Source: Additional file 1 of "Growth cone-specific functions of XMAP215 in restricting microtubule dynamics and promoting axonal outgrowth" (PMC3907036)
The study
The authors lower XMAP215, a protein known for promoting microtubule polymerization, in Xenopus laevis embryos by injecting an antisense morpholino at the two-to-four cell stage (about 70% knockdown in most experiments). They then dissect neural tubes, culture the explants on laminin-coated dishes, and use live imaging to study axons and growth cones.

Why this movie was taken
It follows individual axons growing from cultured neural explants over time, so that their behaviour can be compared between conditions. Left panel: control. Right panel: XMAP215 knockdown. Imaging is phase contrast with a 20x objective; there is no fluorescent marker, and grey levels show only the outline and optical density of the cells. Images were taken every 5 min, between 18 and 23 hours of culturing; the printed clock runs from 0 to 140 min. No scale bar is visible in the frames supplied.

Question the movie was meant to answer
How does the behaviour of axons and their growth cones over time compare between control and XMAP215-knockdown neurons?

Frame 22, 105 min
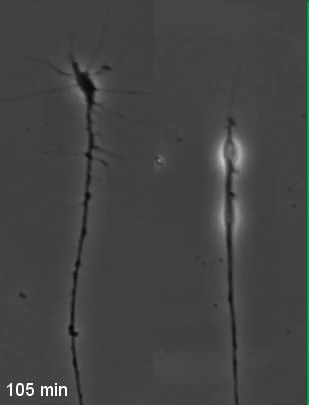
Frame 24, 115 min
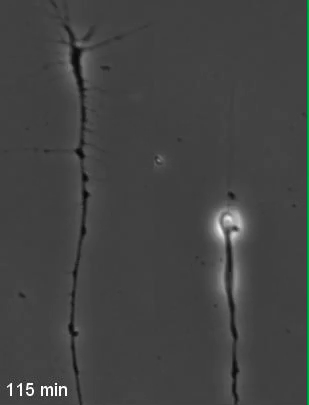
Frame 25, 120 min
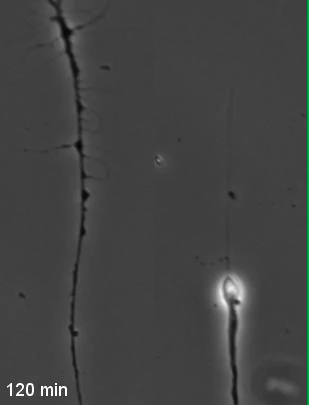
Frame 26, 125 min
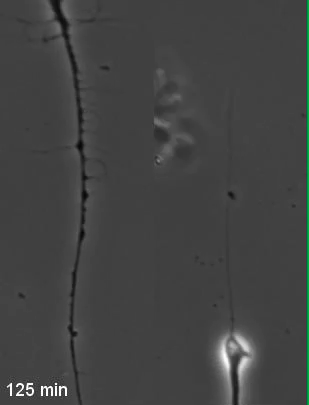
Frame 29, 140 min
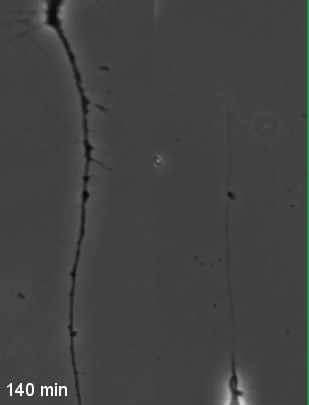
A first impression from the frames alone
The pale-centred body and the side bump swap order, so the body moves separately from the axon surface. At 120 min (frame 25) the pale body sits at the tip with the dark side bump behind it. At 125 min they are almost level. By 130-135 min the bump and a dense process leading to the tether lie ahead of the pale body, which keeps moving toward the explant while the tip nearly holds. The notes mention the pale swelling sliding back but not the swap. Inference: the pale body is not simply the rounded axon end. It could be a vacuole, a bolus of cytoplasm or an organelle cluster pulled back inside the membrane tube, or a small cell sliding along the axon. The tip would then have stayed attached while its contents drained past a surface-fixed bump. This separates membrane anchorage at the tip from rearward movement of contents, which a simple 'axon slides back as a unit' reading misses.

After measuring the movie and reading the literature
Axon swelling slips back past a surface bump
In one filmed frog axon low in XMAP215, the swelling at the withdrawing end slid backward past a small bump on the axon, once; this probably reflects swollen axon contents shifting, but the film cannot prove it.

The tests that would settle the mechanism could not be run: no membrane or cytosol marker, no fast sampling, no second retracting axon. The report concerns one swap in one axon.

The first reader was right about what is visible. In the XMAP215-knockdown axon the pale-centred swelling leads the side bump at 120 min, is about level at 125 min and lies behind it by 130 min. Bump minus core is +14, +8, -11 and -20 px in frames 25-28; the halo centroid gives +8, -1, -16 and -24. The last value is a minimum because the body leaves the field. Debris drifts by a fraction of a pixel per frame, so registration is not the cause. Between 125 and 135 min the front and bump move 4-8 px while the body moves at least 30, a slip of roughly 7-9 um at an inferred scale. Front and bump then retreat 32 px together, so the bump rides with the axon rather than being anchored to the dish.

Is the pale body a separate object? Probably not. At 60 min the growth cone is dark, and five minutes later the same place holds a haloed, pale-centred body: rounding up alone can give this look. The distal halo grows about 2.6-fold from 95 to 135 min, and stays near-constant through the swap, as expected for one bulb that has gathered material or lifted. Measurements against this reading: the body does not clearly stretch as it passes (halo length 38, 35, at least 39 px), most slip falls in one unsampled interval, and the earlier approach of body and bump is uneven. A bulb unfolding beside the bump is the main rival; a dark strand along its right wall at 125 min favours that. A vacuole or small cell is less likely but not excluded.

The control axon never shows such a halo (maximum 426 in 29 frames, against at least 863 in the knockdown panel), but it does not retract here, so it does not test the swap. The EB1 movie cannot either.

Retraction bulbs with trailing membrane fibres are known, as are pearls travelling along Rohon-Beard axons and bulk rearward movement of contents after microtubule disruption. The source paper reports retraction and its blebbistatin rescue. Its montage steps from 120 to 140 min and misses the swap; its other figures do not show it. What remains new is a small detail of a known event. Myosin-driven flow and any XMAP215 link are untested.

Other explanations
1. Bulb unfolds or rotates beside the bump with little flow (~18%). For: in f26 a dark strand runs from apex along the body's right wall to the bump; most slip occurs in one unsampled 5 min interval. Against: halo centroid moves +26 px while the bump moves +12.
2. The f27 bump is new, or the f27 body is another swelling (~8%). For: 5 min gaps; a second swelling was tracked only to f25 (y~386) and another halo sat at y~400 in f7-f20. Against: bump contrast is 68, 67, 67 in f25-f27 on the same side; total halo is continuous in f26-f28.
3. Separate small cell, large vacuole or organelle cluster (~9%). For: smooth oval with pale core, and length of only 35-39 px in f26-f28 does not show strong deformation. Against: pale core arises from a dark growth cone in 5 min, and halo grows 2.6-fold. Not strictly excluded.
4. Actin wave: travels tipward, opposite direction; <3%.
5. Drift or debris artefact: excluded for the swap.

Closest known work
Nearest: PMC3705140 (passages opened): NG108-15 growth cones condense into a retraction bulb or leave membrane fibres attached to the substrate; microtubules condense in the bulb and move back. Same: bulb, trailing tube, contents moving back. Differs: fluorescent markers, a cell line, no bulb passing a surface bump in the passages read. Left as new: one bulb passing a surface landmark while the axon front is nearly stalled.
PMC12114523 (passages opened): zebrafish Rohon-Beard axons show 'traveling pearls', bubble-like regions moving along an axon. Same: swellings move along the tube. Differs: in vivo, not a retracting end.
PMC5544698 (passages opened): nocodazole causes bulk rearward movement of docked mitochondria in the distal chick axon as growth cones retract. Differs: no swelling, no surface marker.
PMC5741660 (passages opened): actin waves move tipward, opposite direction.

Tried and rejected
Kymograph of shaft marks: apart from the bump, marks could not be linked reliably at 5 min intervals, so flow in the shaft is unmeasured. Strong stretching of the body: measured and weaker than my eye estimate, so withdrawn. Forward swap of the proximal swelling past another bump in f8-f12: identity unsure, not claimed. Inner width from halo peaks was unstable in f24-f25 (8 and 12 px, against 15-22 elsewhere), so the earlier 4-5 um body width and the argument that a cell would not fit are dropped. EB1 movie: no matching event. Ten searches gave no report of a bulb passing a surface bump; weak evidence of absence.

